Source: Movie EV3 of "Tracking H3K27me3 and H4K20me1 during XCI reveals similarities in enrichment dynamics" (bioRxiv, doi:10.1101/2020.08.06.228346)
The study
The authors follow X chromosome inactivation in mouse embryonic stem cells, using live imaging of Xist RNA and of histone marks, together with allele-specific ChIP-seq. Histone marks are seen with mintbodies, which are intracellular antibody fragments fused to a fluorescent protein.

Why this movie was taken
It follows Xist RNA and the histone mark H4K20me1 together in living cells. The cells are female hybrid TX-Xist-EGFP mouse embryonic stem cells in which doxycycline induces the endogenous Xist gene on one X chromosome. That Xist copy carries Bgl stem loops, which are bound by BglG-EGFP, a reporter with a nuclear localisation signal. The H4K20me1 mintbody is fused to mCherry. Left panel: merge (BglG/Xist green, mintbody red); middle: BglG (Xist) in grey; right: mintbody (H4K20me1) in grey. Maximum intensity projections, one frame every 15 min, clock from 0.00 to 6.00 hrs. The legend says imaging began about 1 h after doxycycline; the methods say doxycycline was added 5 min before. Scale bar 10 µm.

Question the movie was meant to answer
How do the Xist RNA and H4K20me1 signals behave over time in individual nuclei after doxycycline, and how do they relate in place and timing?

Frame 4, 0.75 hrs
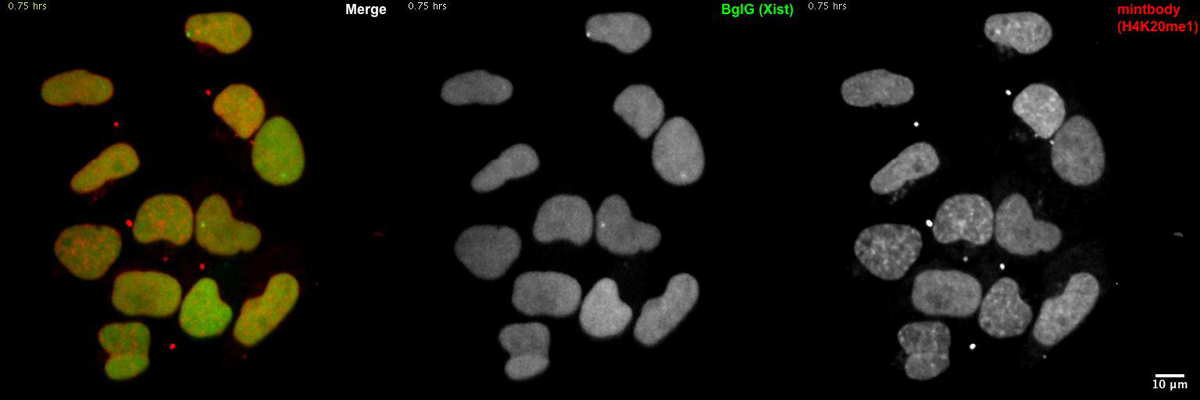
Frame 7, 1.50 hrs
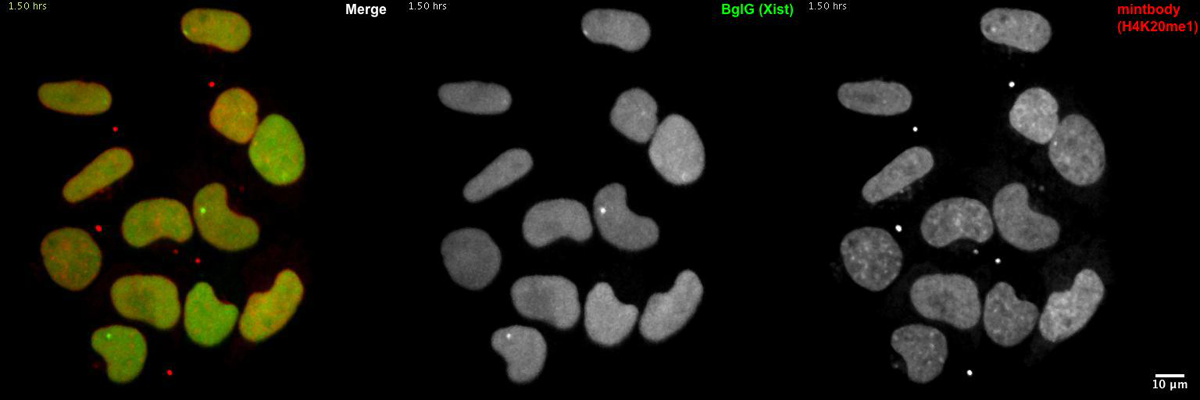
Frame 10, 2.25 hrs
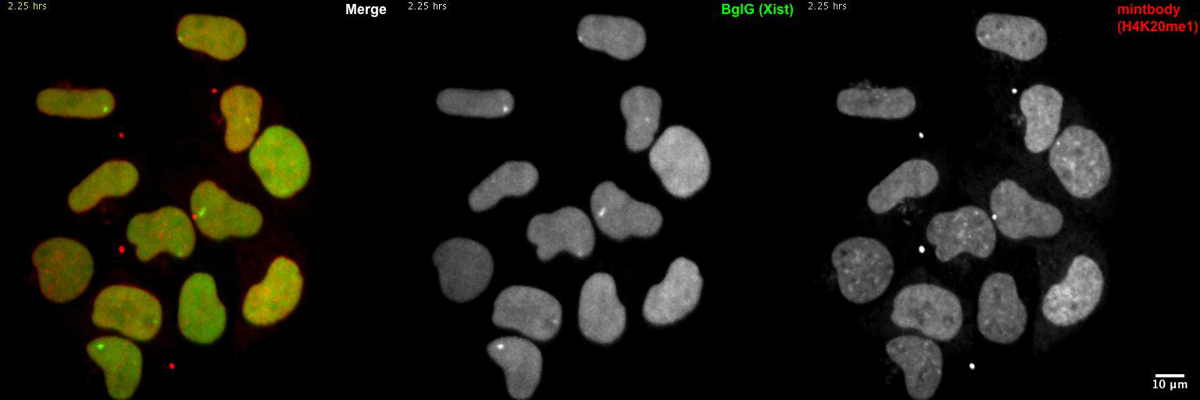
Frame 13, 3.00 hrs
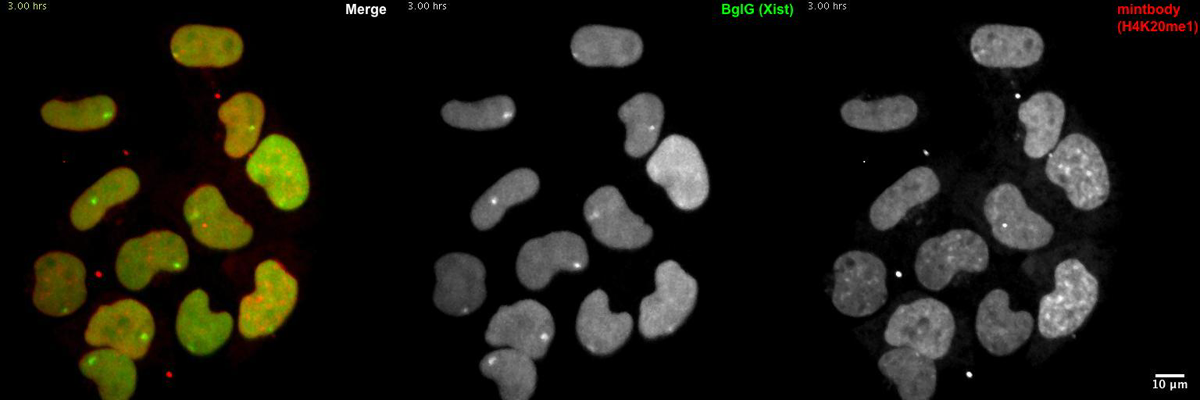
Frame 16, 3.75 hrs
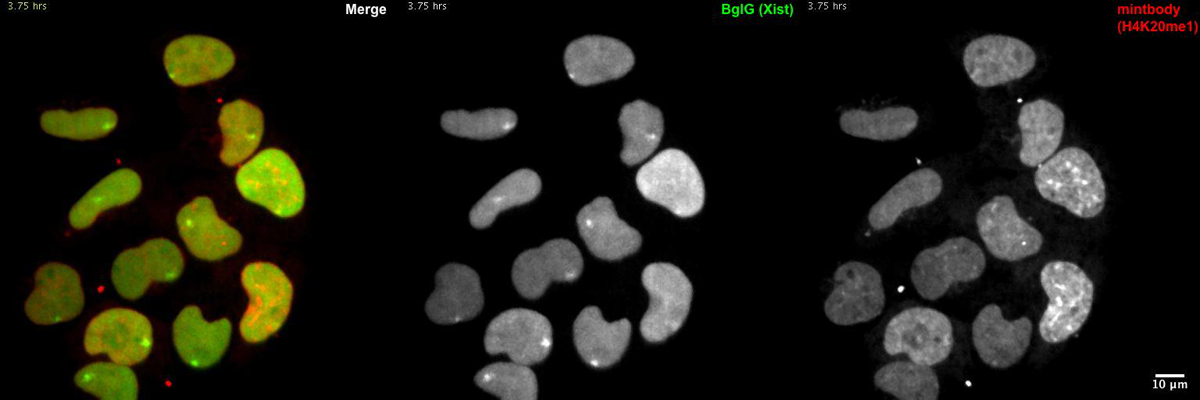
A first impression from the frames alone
H4K20me1 enrichment starts while Xist is still a small focus, before any chromosome-wide cloud. Seen: BglG foci stay compact or broaden to a few micrometres. Earlier measurements put mintbody at the focus level with matched chromatin at onset, about 1.2 times an hour later, and 1.2-1.4 times later still. Known: H4K20me1 is enriched on the inactive X. Inference: the mark may begin at or near the Xist locus and its first contacts, without needing full coating. Smooth chromatin in the flat and leftmost nuclei makes chance overlap less likely. Local compaction or projection could still mimic a gain.

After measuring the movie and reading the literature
H4K20me1 builds up within an hour of Xist
In all 12 nuclei of one movie the histone mark H4K20me1 became enriched at the Xist RNA spot by about one hour after the spot appeared, a delay close to the 45 minutes the source paper reports, but in most nuclei the Xist spot was already widening by the time the gain was clear.

What this movie cannot test comes first: it has no DNA or H2B channel, no marked X locus, no 3D data and no Xist-free partner. Cause and genomic start point therefore stay open.

Xist RNA coats one X chromosome and brings repressive marks with it. The first reader proposed that H4K20me1 begins to rise while Xist is still a small focus. I tracked all twelve nuclei and their BglG foci, comparing the mintbody at each focus with edge-matched sites in the same nucleus.

The delayed gain is real. At first appearance the mintbody is level with control sites (0.97). It averages 1.09 half to three quarters of an hour later, 1.18 at about an hour and 1.25 at three to four hours. At one hour 12 of 12 nuclei are above 1. After correction for multiple tests the gain is significant from 0.75 h (p=0.020), not at 0.5 h (p=0.063). Rotated sites stay flat, and bleed-through fails because green jumps at onset while red does not.

The small-focus part holds only in part. At 0.5-0.75 h 8 of 11 measurable nuclei have an Xist area below 5 um2, and 6 of those 8 show red of 1.10 or more. At 1-1.25 h, when the gain is firm, just 3 of 11 are still that small, though all three are enriched. At first sustained excess, 4 of 11 were below 5 um2 and 7 of 11 were 5-12 um2. So a full-size cloud is not needed, but marking and spreading overlap. No dependence on area was detected, but the samples are small and a modest one is not excluded. A faint wide Xist coat could also lie below the BglG background.

Compaction remains a rival. The paper states that H4K20me2/3 is not enriched on the inactive X, and super-resolution work places compaction after Xist spreading; neither settles it here. In the H3K27me3 movie 8 of 11 tracks rise and 3 do not, so the delayed rise is not particular to this mark.

The source paper already reports the main result: a 45 minute delay in at least 30 nuclei, plotted in Fig. 3C, with ChIP-seq enrichment near Xist and entry sites at 12 h. Fig. 2 shows both marks together on the inactive X in differentiating cells. Only the Xist area at the start of the gain is left as new, from twelve nuclei in one projected movie.

Verdict: real, largely explained, and mostly already in the source paper.

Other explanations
Missing tests first: no H2B or DNA channel (density), no marked Xist or distal X locus, no 3D stack, no Xist-free movie; none can be run on these files.
1) Green bleed-through: about 3%. At onset green is 1.41 and red 0.97; green-red correlation in the first 15 min is 0.12.
2) Chance overlap, edge, projection or cell-cycle texture: about 3% as general cause, given edge-matched and rotated controls. Late brightening adds noise in nuclei 4, 6 and 11.
3) Local compaction raising all histone signal: 10-15% as main cause. Against: paper text says H4K20me2/3 is not enriched on the Xi (panel EV4A not seen); super-resolution work puts compaction after Xist spreading, over days of differentiation, a different system. The H3K27me3 rise does not separate these.
4) Faint chromosome-wide Xist coat below detection: about 35%; removes 'before any cloud', leaves the timing.
5) Xist locus or first contacts marked first: about 30%, untested here; ChIP at 12 h shows enrichment near Xist and entry sites, too late to show the start.
Rivals 4 and 5 concern place, not timing, and are not exclusive.

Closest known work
Nearest: the source preprint 10.1101/2020.08.06.228346 (opened) and its journal version PMC7926250 (selected passages opened): same cells, mark and lag. Left as new: only Xist domain area at the time the gain begins (8 of 11 below 5 um2 at 0.5-0.75 h, 3 of 11 at 1-1.25 h). PMC6333919 (passages opened): H2AK119Ub and then H3K27me3 start around Xist and entry sites; other marks, population ChIP. PMC449785 (passages opened): H4K20me1 marks the Xist-expressing chromosome in undifferentiated ES cells, independent of silencing; fixed cells after days. PMC4108088 (passages opened): Xist foci spread before Barr body compaction; H4K20me1 timing not found there.

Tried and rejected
Bleed-through and rotated-site tests did not explain the gain. Disc radius 2-4 px and onset shifts of one frame leave the rise in place, though the exact lag moves by about 15 min. Small-versus-large comparison at matched times: no detectable difference, n=11, low power. Foci below 5 um2 at 1.75-3 h give 1.14 in 5 nuclei, below the all-nuclei 1.18-1.23, so a modest link with size remains possible. Near-saturated red pixels reach 0.2-0.4% late and may cap late ratios. Pre-onset positions are back-extrapolated, a weak baseline; the paired rise from onset may include some regression from low starting values. Nucleus 4 has a weak focus and nucleus 5 loses its Xist signal around frames 19-24. Leaving out nuclei 4 and 11 keeps 1.09 at +0.75 h.

